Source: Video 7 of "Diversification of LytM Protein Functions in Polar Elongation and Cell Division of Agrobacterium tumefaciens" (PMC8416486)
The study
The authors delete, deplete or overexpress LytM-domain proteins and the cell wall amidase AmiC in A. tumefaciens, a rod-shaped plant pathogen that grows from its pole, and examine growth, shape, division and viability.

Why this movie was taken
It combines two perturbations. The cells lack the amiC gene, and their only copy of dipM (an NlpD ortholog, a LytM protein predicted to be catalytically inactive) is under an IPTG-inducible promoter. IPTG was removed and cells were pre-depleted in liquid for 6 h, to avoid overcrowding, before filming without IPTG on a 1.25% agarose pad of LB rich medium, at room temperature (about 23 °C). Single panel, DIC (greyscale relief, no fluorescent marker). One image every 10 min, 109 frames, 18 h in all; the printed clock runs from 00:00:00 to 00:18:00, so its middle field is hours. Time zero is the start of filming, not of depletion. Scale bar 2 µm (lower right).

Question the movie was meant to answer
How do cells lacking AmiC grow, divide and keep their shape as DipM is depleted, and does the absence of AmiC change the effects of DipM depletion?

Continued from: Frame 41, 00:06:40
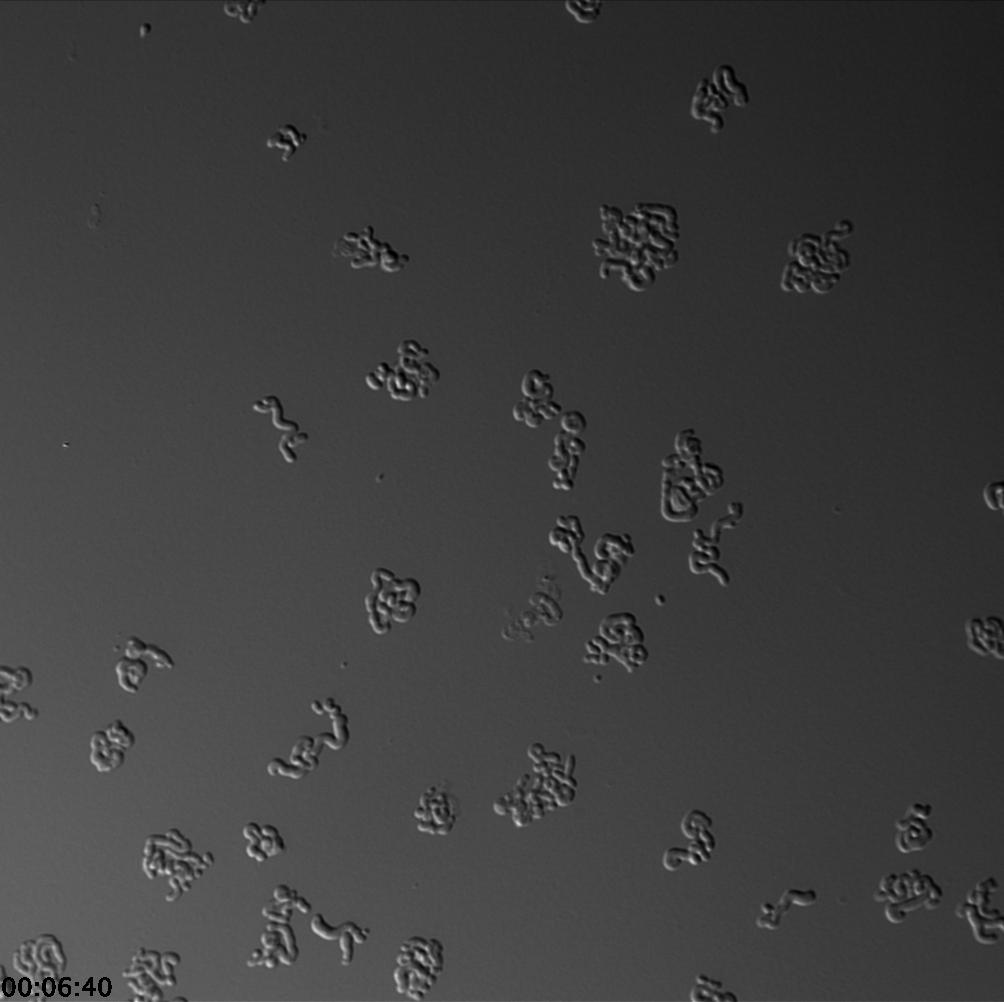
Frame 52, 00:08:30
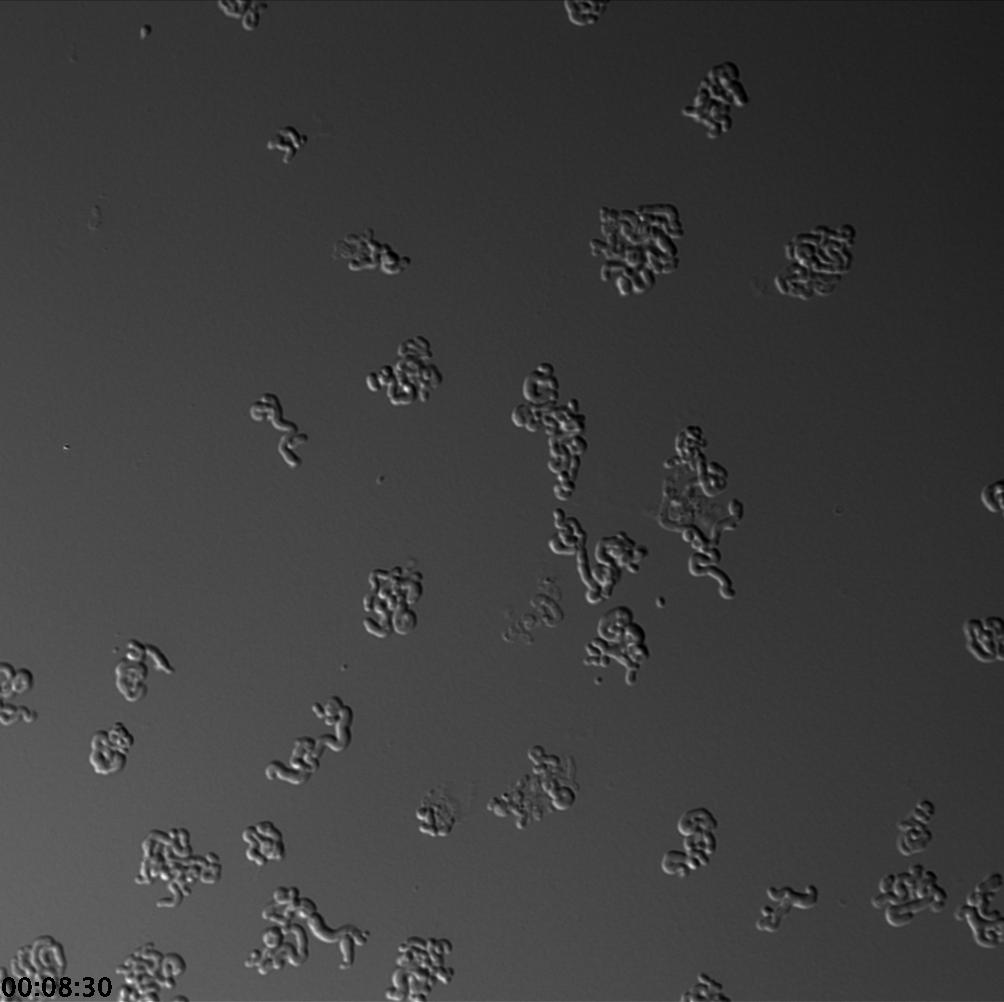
Lysis is now spreading piecemeal through several connected groups, more consistent with compartments failing one by one than with whole clusters sharing a cytoplasm. The compact group with granular debris loses much of its remaining mass at about 00:07:00. In the lower branched group beside it, many lobes turn faint and granular from about 00:07:50, yet a round body and a short chain persist, and the elongated group with the rounded end loses several lobes at the same time. In the large looped group, part of the interior loses relief by about 00:08:00, and the rest of the broad loop fades by 00:08:30, while rounded lobes at its upper end and the rods below stay firm. The survivors probably have closed membranes but remain held by uncut wall, although some could be separate cells merely adhering.

Other cells keep adding rounded lobes, and growth brings the formerly slender unit against its neighbour, obscuring its curled tip. Lysis does not track width alone: some broad lobes survive while narrower ones die. More deaths without AmiC strengthen the case for another DipM role, but stress from failed separation could also contribute.

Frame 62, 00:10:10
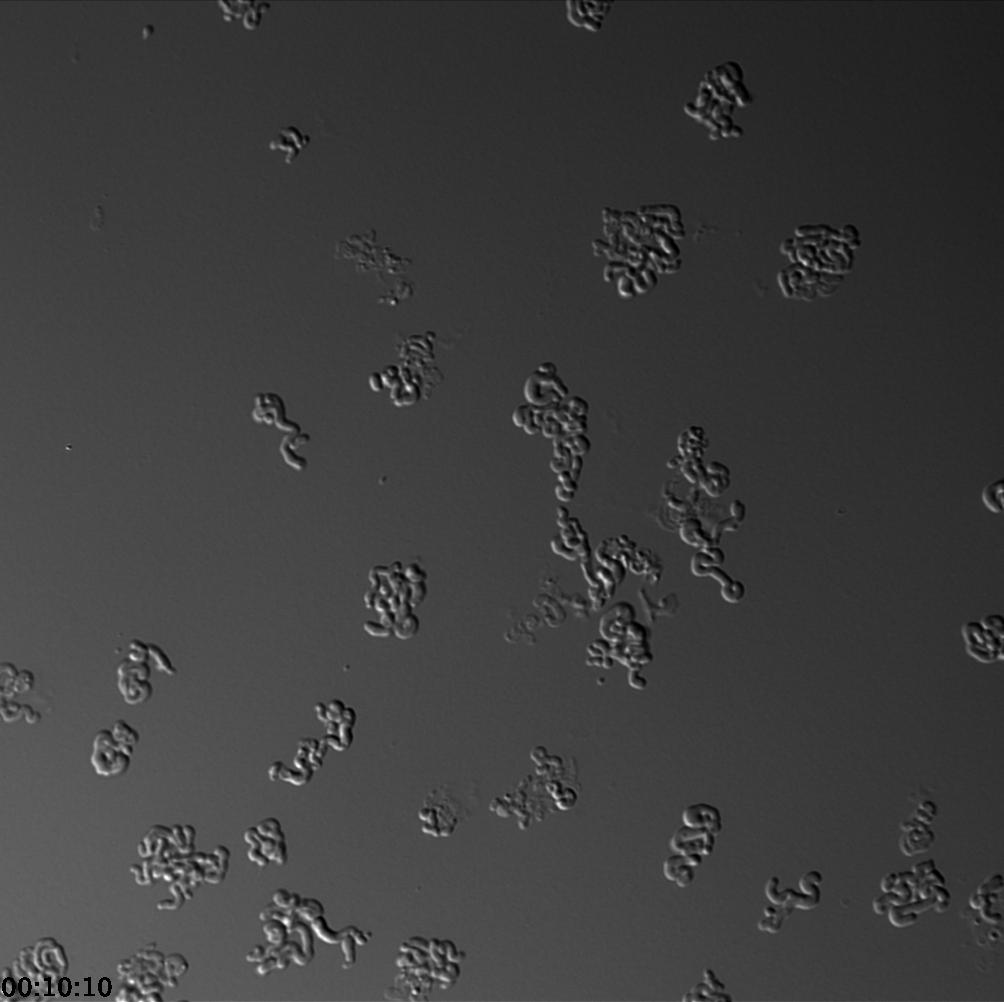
Lysis is now repeatedly striking groups that have already lost some members, leaving fewer survivors. The elongated group with the rounded end loses nearly all its remaining relief in steps between about 00:09:00 and 00:09:40, first shedding a strand of granular material. In the compact group below it, one side empties by 00:08:50 while the adjoining lobes stay firm for the next 80 minutes, again fitting closed membranes between attached units. The forked central group loses part of an arm by 00:09:10, and faint strands appear beside it, probably expelled contents and wall remnants. Two groups at the field's edge also lose long cells or lower lobes, by 00:09:40 and 00:10:10.

Survivors are still curving. The free tip of the chain below the looped group keeps elongating while it bends sideways, and closes by about 00:09:20 into a ring about 3 µm across with a visible central gap. The bulb-like end is thus a curled rod, not a ballooned pole. Its position fits continued growth at that pole with more wall added on one flank, though DIC cannot show where wall is inserted. The curled tip stays intact, so curling and lysis are separable.

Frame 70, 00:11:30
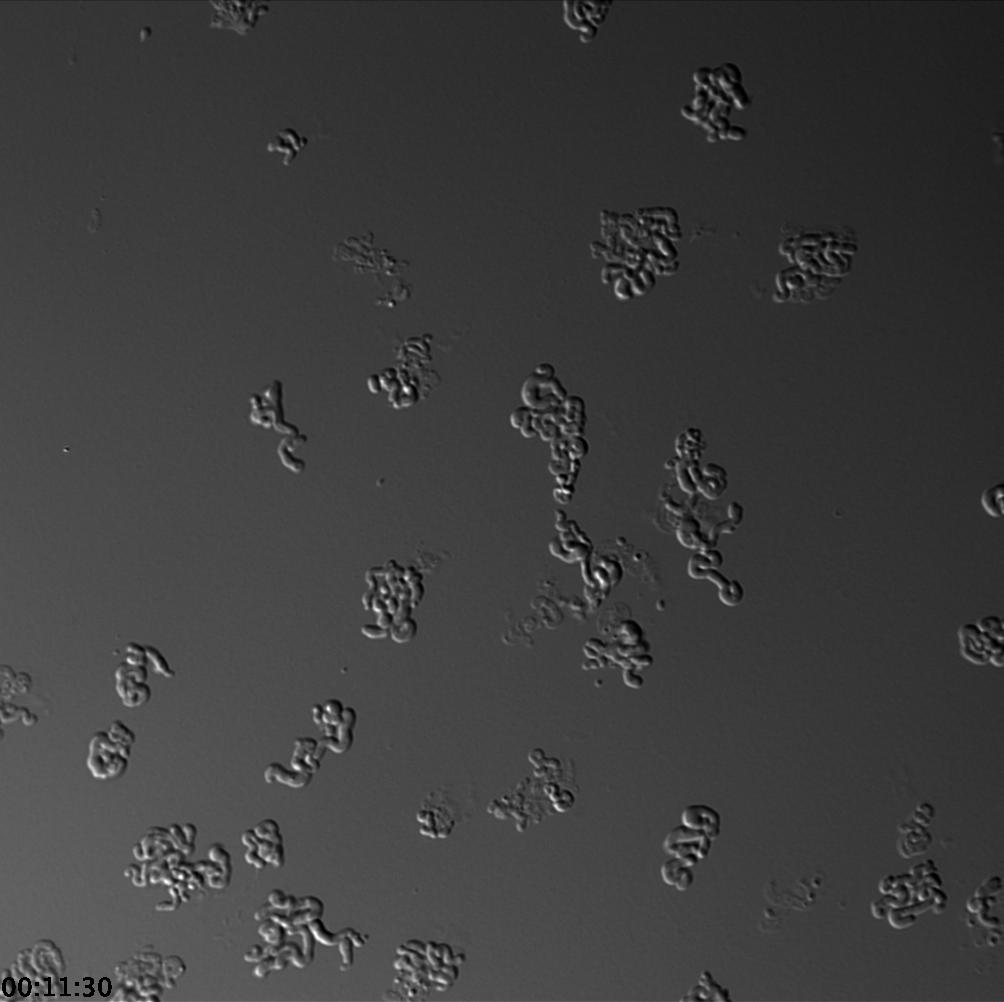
Lysis is now emptying both whole connected groups and single attached cells, so the extent of cytoplasmic sharing probably differs between groups. The branched, curved group near the lower edge goes from firm to faint fragments within one interval, between 00:10:20 and 00:10:30. One of the larger groups near the upper edge loses its outer lobes by 00:11:00. The forked central group loses its remaining outer arm between 00:11:20 and 00:11:30, leaving granular debris, while the adjoining lobes stay intact. Just below it, a large coiled cell fades between 00:11:10 and 00:11:20 and the units attached to it survive. Its ghost keeps a rounded outline, so the wall stays largely in place. The curled tip ending the chain nearby remains intact, so a coiled shape is not immediately fatal.

In the small group with a rounded end and a thin tail, that end turns angular and sends out an arm, whose tip advances by nearly 2 µm from about 00:10:40 to 00:11:30. The advance is steady, about 0.3 µm every ten minutes, so it fits growth with uncurling. Some cells therefore still elongate while others lyse.

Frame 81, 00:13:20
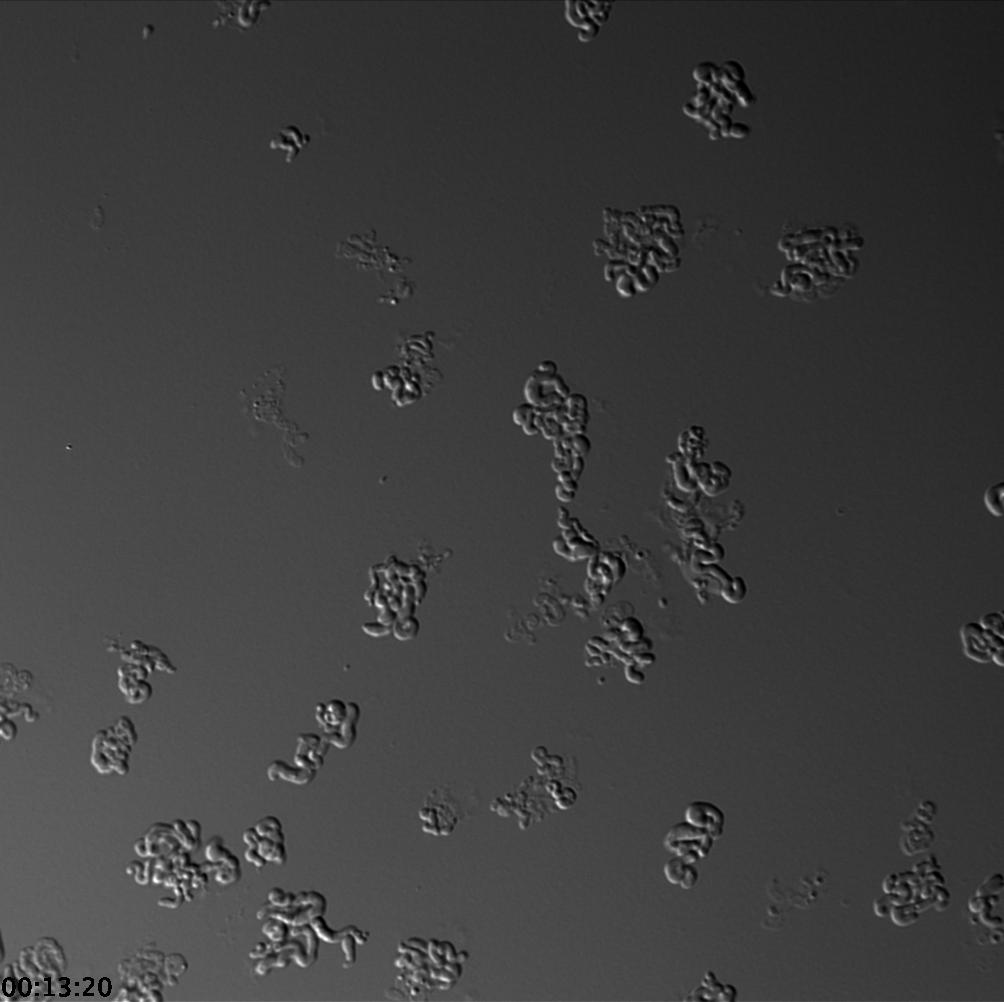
Lysis keeps removing cells while most survivors add little material. The angular group, whose arm was still lengthening, loses all its relief between 00:12:00 and 00:12:10, together with the curved unit on its thin tail, leaving a faint outline in place. Emptying of both ends within one interval, through that narrow link, suggests that they shared cytoplasm, although two near-simultaneous failures remain possible. This cell was elongating until it died, so lysis is not confined to cells that have stopped growing.

Elsewhere loss is partial. In the group with the pointed side arm, the upper part and the arm together lose about a third to two-fifths of their relief between 00:12:10 and 00:12:20, then stay at that weaker level while the lower lobes stay firm. A partial loss of turgor or contents in a shared compartment would explain it. The branched chain below the looped group loses its side arm and some middle units by 00:11:50 but keeps its curled tip.

The total area covered by cells barely changes in 110 minutes, although a few compact groups still enlarge and their lobes thicken. Wall damage or crowded, uneven nutrients could be slowing growth. None clearly releases a daughter.

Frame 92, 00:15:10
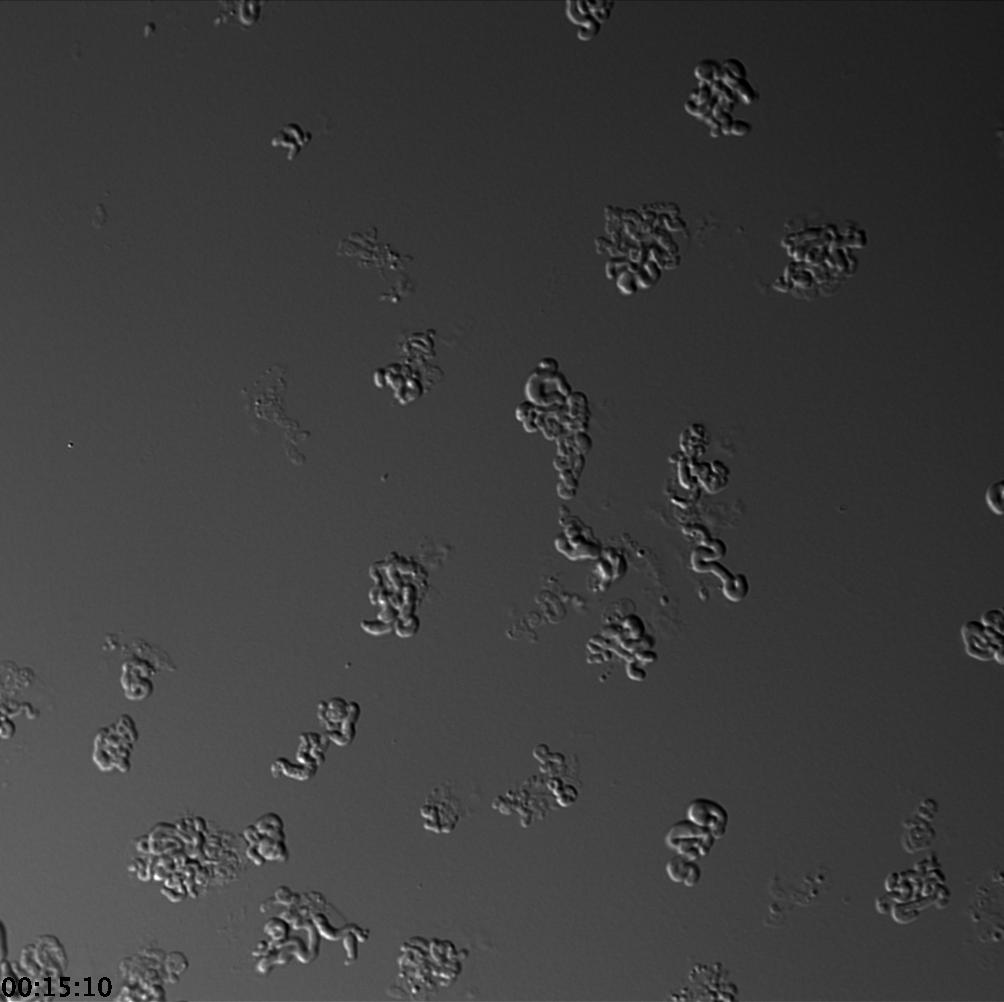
Lysis continues compartment by compartment, so clusters shrink by losing attached members rather than by releasing daughters. The group cut by the lower edge of the field becomes granular between 00:13:50 and 00:14:00. In the large lower cluster, the broad curved side unit becomes granular debris between 00:14:10 and 00:14:20, while many lobes beside it and the neighbouring compact group stay firm. The group with the pointed arm loses that already weakened arm and its upper part between 00:14:20 and 00:14:30, but its curled lower body survives, and the forked central group loses its lower end in the same interval. The branched group below loses much of its upper arch by 00:13:40, yet its forked arm persists. In the largest group, members on one side fade gradually. These sharp limits support closed membranes between at least some joined units.

The curled chain tip and another group's very broad lobes remain intact, so width alone still does not predict death. Only a few survivors, such as the compact group beside the large cluster, visibly enlarge, suggesting that loss now outpaces growth.

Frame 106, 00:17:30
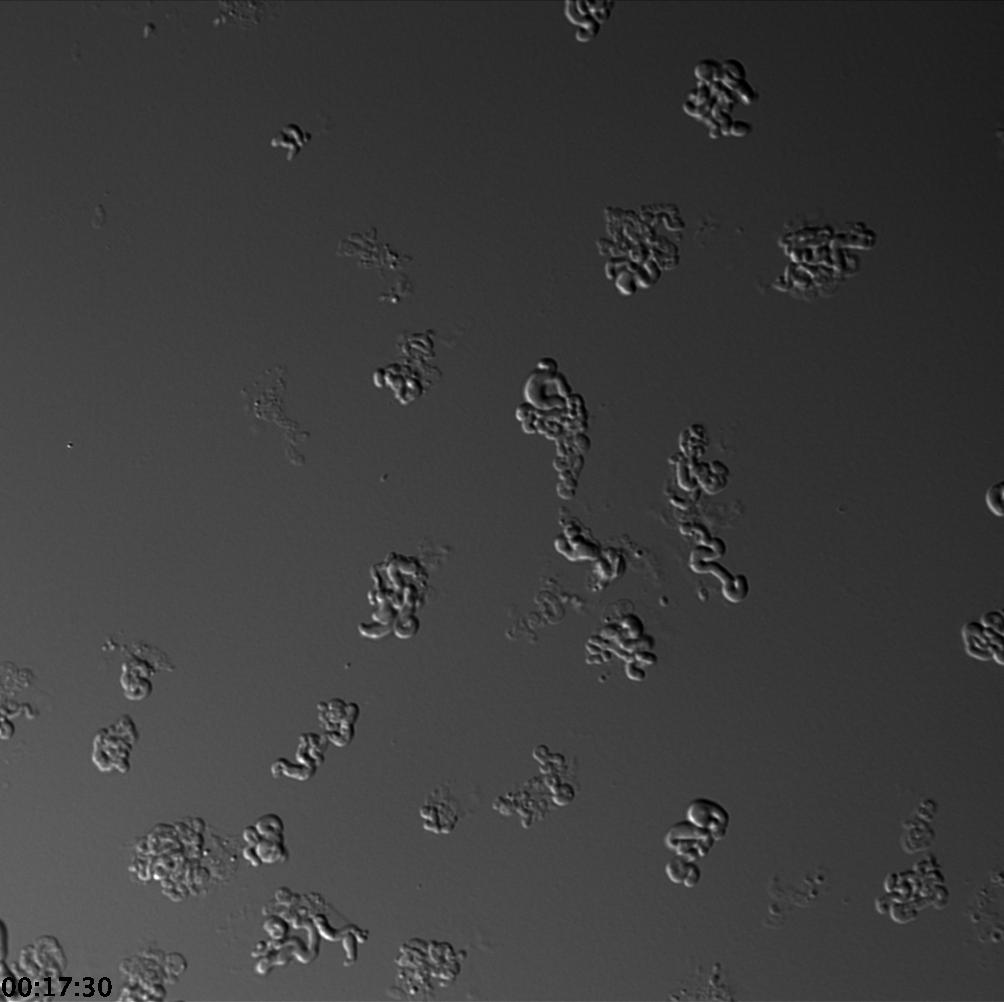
Lysis continues through groups that had already lost members, while a few survivors still grow. The group at the upper edge of the field loses its remaining curved cell between 00:15:40 and 00:15:50 and becomes granular debris. In the large lower cluster, firm rods fade progressively into a granular mass, consistent with compartments failing one after another. Its compact neighbour stays firm, so death does not spread simply by contact. In the lower branched group, one of the few lobes that had survived since its main lysis loses relief between 00:17:20 and 00:17:30, showing that a spared compartment can outlive its neighbours by many hours and still fail.

The partly lysed group farthest toward the upper right lengthens one side arm, and a few lobes elsewhere broaden slightly. DipM loss without AmiC has therefore not abolished growth at almost 24 h since IPTG removal, though most survivors are nearly static. The curled chain tip remains intact, and no group clearly releases a daughter.

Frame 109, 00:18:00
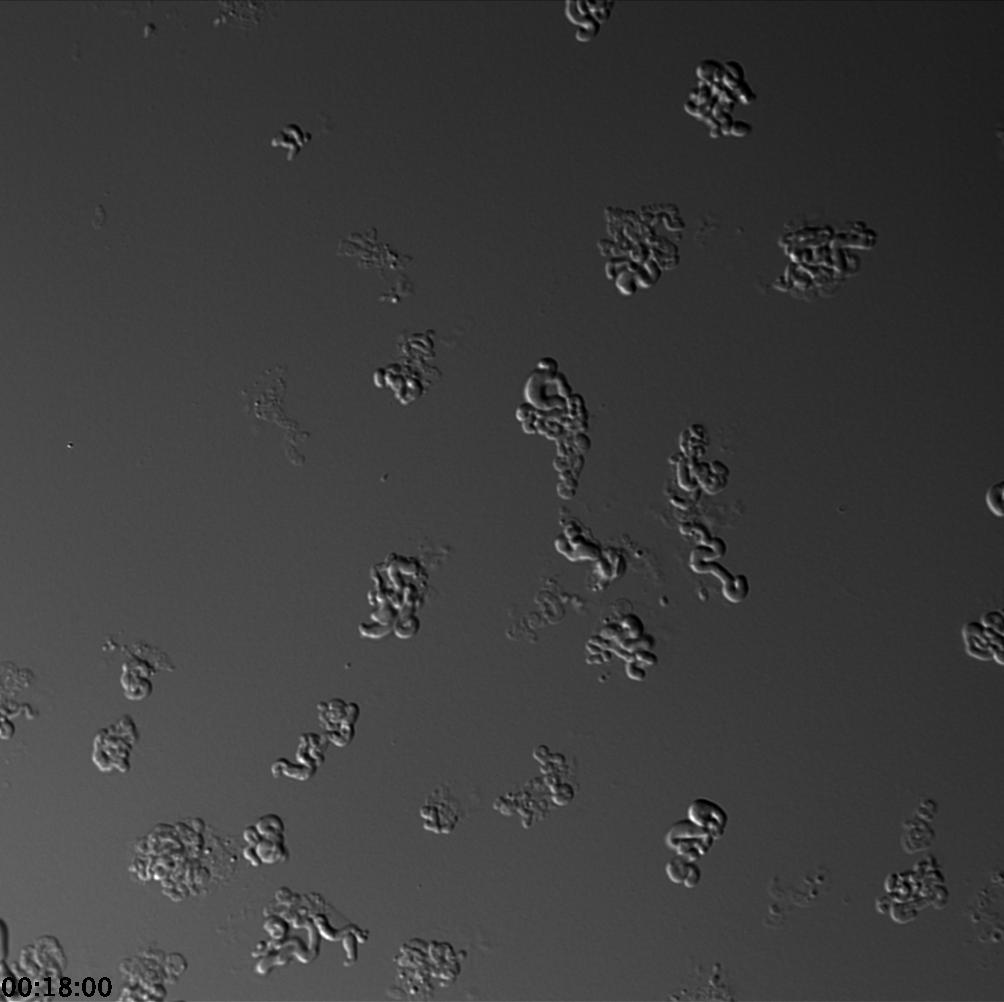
The cells make no clear change in the last 30 minutes. No further lobe visibly lyses, the curled chain tip and the group with very broad lobes keep firm relief, and no daughter comes free. Half an hour is short for these cells, so the pause does not show that lysis has stopped, but it fits survivors that now add almost no wall. Ghosts and granular remnants stay in place beside intact lobes, as expected if uncut wall or adhesion still holds them.

After 24 h without IPTG, the outcome is early growth in packed, curled groups, then thickening of some cells, piecemeal lysis and near-arrest. Missing AmiC therefore does not protect cells from severe defects as DipM falls. DipM probably also acts through other wall enzymes or the division machinery, although DipM levels were not measured; in *Caulobacter*, DipM stimulates a lytic transglycosylase as well as AmiC (PMC10336132). The strong curvature and compact packing could owe much to missing AmiC, because *amiC* mutants that retain DipM look similar in the study's companion movie but keep growing with little lysis.

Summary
*A. tumefaciens* rods grow from a pole, build a septum at midcell, then must cut the shared peptidoglycan to free the daughters. These cells lack the amidase AmiC and receive no inducer for DipM, though DipM levels were not measured. At 00:00:00, after 6 h of depletion, most already form lobed, curved or branched groups. The groups roughly double their area in the first 4 h, extending arms without clearly releasing daughters. An early, isolated lysis occurs between 00:01:20 and 00:01:30. Several tips curl into rings, one by about 00:04:00 and another by 00:09:20, and some cells later thicken. Lysis destroys most of one group in two steps between 00:05:20 and 00:05:40, then from about 00:07:00 spreads piecemeal, emptying some lobes while attached neighbours stay intact. Total area stops rising between about 00:10:00 and 00:12:00, although one arm still lengthens by 00:17:30. At 00:18:00, 24 h after IPTG removal, ghosts and debris lie beside intact, often curled or broad cells. Weak, poorly shaped wall under turgor probably explains the deaths.

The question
The movie answers this partly. It shows clearly that cells without AmiC keep growing early in DipM depletion (00:00:00 to 00:06:40), stay in packed groups, curl and branch, and increasingly lyse (00:06:40, 00:13:20, 00:18:00). Missing AmiC therefore does not prevent severe defects, which fits DipM acting through more than AmiC; in *Caulobacter*, DipM also stimulates a lytic transglycosylase (PMC10336132). The study's companion movies help divide the effects. *amiC* mutants that retain DipM are already strongly curved and tightly packed, yet cover five times their starting area in 10 h with little lysis. DipM-depleted cells that retain AmiC start mostly as single rods, then branch, thicken, slow and lyse piecemeal. Curvature and compactness here thus resemble AmiC loss, and lysis and growth arrest resemble DipM loss. Lysis is clear only after about 8 h of filming when AmiC is present, but much earlier here, so AmiC loss may worsen the depletion; with one movie each and different starting states, this is only a hint. Failure to release daughters is weak evidence, because wild-type sisters also stay packed on agarose and DIC cannot distinguish uncut septa from adhesion.

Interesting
1. Lysis empties two linked ends at once in one group (00:12:00 to 00:12:10), two blocks of lobes in succession in another (00:05:20 to 00:05:40), and a single coiled cell elsewhere (00:11:10 to 00:11:20). Septation may stop at different stages, before or after membrane closure. I am moderately sure; photobleaching cytoplasmic GFP in one lobe, with a membrane dye, would test sharing.

2. The bulb-like end of one chain is a growing tip that bends from about 00:08:10, closes into a ring by 00:09:20 and survives to 00:18:00. Wall may be added or cut unequally around the growth zone, probably a result of missing AmiC. I am sure of the curling, less of its cause; pulses of fluorescent D-amino acids with a labelled pole marker would map insertion.

3. A small compact group near the upper edge more than doubles in area until about 00:05:10, then stays the same size and firm to 00:18:00. Non-growing cells may escape lysis if damage requires active wall synthesis; one cell that was still elongating lysed at 00:12:10. This is a guess from a few cells, and some growing cells also survive; relating growth rate to death time in many cells, and slowing growth by nutrient limitation, would test it.

